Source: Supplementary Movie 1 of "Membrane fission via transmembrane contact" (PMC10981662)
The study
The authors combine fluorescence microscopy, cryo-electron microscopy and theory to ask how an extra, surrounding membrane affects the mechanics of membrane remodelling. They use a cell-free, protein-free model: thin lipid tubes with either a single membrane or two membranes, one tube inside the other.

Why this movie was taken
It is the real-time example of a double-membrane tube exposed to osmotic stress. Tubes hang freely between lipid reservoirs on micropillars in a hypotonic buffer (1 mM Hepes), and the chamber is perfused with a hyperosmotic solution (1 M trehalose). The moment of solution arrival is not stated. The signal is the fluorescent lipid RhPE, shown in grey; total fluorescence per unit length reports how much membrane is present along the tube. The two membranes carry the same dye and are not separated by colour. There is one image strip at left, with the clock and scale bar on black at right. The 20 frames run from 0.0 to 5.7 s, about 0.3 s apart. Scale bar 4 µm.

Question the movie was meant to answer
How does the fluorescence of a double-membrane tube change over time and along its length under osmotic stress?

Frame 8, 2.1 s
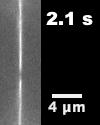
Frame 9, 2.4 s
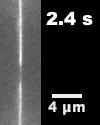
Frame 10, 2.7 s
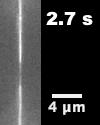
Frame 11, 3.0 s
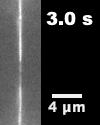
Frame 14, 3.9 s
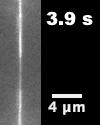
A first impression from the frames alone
Thin and full tube coexist along one continuous tube, separated by abrupt fronts, and the thin state has a fixed membrane content. Seen: after about 2.4 s the dim segment widens from about 2.2 to 4.5 µm while its RhPE level stays near 40% of the starting value, with a line still joining the aligned flanks. It grows at its ends rather than deepening. Established: a single-membrane tube at uniform tension and pressure has one preferred radius and lipid evens out its tension, so a long-lived step in membrane content needs a second stable or metastable state. Inference: the nested geometry may supply that state: an inner tube collapsed into a filament, an inner tube broken and withdrawn, or both tubes narrowed. A level below one half suggests the outer tube narrowed as well, unless blur or background lowers the estimate.

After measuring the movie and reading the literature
Cut inner tube likely retracts, leaving thin thread
In one movie of a lipid tube nested inside another and squeezed by osmotic stress, a dim gap opens and widens for about 3 seconds while a thread with 42-46% of the original membrane signal still bridges it, most simply because the inner tube has snapped and pulled back inside a thinner but unbroken outer tube.

Limits first. Only one osmotically stressed double-membrane tube is available as a movie (1 of 1), both membranes carry the same dye, and no test here can show which one broke.

What is seen. Membrane content per length is steady for 1.5 s, dips slightly at 1.8 s, and in one short stretch drops to about 0.42 of its starting value by 2.4 s. That stretch widens from 2.5 to 4.6 µm while its level stays flat until 5.1 s, in 10 of 10 frames. Twelve ways of measuring give 0.42-0.46 with no meaningful trend. Rows are full or thin, with few between. The tube then breaks. The first reader's observation is confirmed, with two refinements: the fronts slow and nearly stall (tau 0.7 s), and they are steep but usually wider than the blur.

What it probably means. The reader inferred a second stable or metastable state and listed three candidates. The most ordinary is enough: the inner tube broke and its ends withdrew, leaving one membrane between the fronts. No new nested state is needed. An unchanged outer tube would leave 0.65-0.71 of the signal on the paper's average radii, so on this reading it narrowed too, as the authors expect; theory gives 0.35 for a fully relaxed one (radii). This part is inference.

What speaks against it or stays open. The flank gains less signal than if both membranes slid outward, but the implied sliding share changes with integration width, from 0.13 to 0.40 on average, so this cannot decide. The thread sits near 10 nm, well above the 5.1 nm reported for single-tube scission. The displayed cryo-EM fission shows both membranes retracting together, under flow. An inner filament or outer-first break is not excluded, and the stall is unexplained.

Controls. The one printed single-membrane sequence breaks without a widening two-level gap (by eye). Supplementary Movie 3, under flow and of unstated lamellarity, thins gradually. Neither is a matched replicate.

In print. Fig. 1b appears to show the same event, and its cartoon gives this explanation; the text says the inner tube presumably breaks first. Its time labels differ from the movie clock (2.5 against 3.3 s between the two breaks), so rates are provisional. The group's theory paper, PMC11617631, describes the same sequence. What remains new is a set of numbers from one tube: thread level, its constancy, and the near-stall.

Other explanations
1. Inner tube collapsed into a long worm-like micelle still joined to the flanks, about 10%. For: theory allows elongation and elongated micelles are seen in single tubes (Supp. Fig. 3). Against: favoured only above about 2 Dyn/cm; a 10 nm single tube would be near 0.4 mN/m, assuming kappa about 20 kT (inference). Not excluded optically.
2. Both membranes intact but narrowed, two coexisting nested states (the first reader's premise), about 7%. For: bimodal profile; no dye separation. Against: not needed to reach 0.43; the flank gain is smaller than a both-membrane slide predicts, though lipid loss weakens this.
3. Outer tube broken and withdrawn, inner left, about 5%. For: the inner share 0.29-0.35 is nearer 0.43 than the unrelaxed outer share. Against: the inner tube would have to widen; the authors report never seeing outer fission in cryo-EM.
4. Single-tube thinning or wrong lamellarity, about 2%. Against: the one single-membrane sequence does not do this.
5. Drift, focus, bleaching or display artefact, about 1%. Against: flanks stay bright and aligned while the level falls locally.

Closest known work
- PMC10981662 (source paper, opened): nearest. Same event type and same inner-first reading in Fig. 1b. Left over: thread level, its constancy, near-stalling fronts, implied outer narrowing, all from 1 tube.
- PMC11617631 (Biophys J 2024, opened in passages): same sequence in theory (inner ruptures, capped ends retract inside the outer tube, outer breaks later), with the outer membrane curving inward towards the single-tube radius when the inner one collapses. Differs: nanometre theory plus cryo-EM; no micrometre-scale time course in the passages read.
- PMC5472732 (title and abstract only): inner-compartment constriction before division in neuronal mitochondria; not a protein-free tube.
- PMC6286342 (title and abstract only): Drp1 constricts and severs preformed tubes; no nested-tube result in the abstract.
Searches for coexisting radii or fronts found nothing closer.

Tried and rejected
- Square-root front law: worse than the exponential stall. The power-law exponent depends on assumed onset (0.30-0.51).
- Row-74 dip as illumination: absent from the background, present before the event.
- Thread width: FWHM about 330-360 nm, blur-limited, so gives no radius.
- Frame 19 as a 5 nm critical radius: rejected, flanks already tapering.
- Flank sliding fraction as a decisive test: demoted, since it varies with integration width. A first attempt failed on an indexing error.
- Lower-flank correlation: best shift at the search limit, not used.
- Movie 3 left-tube trace: background too uneven.

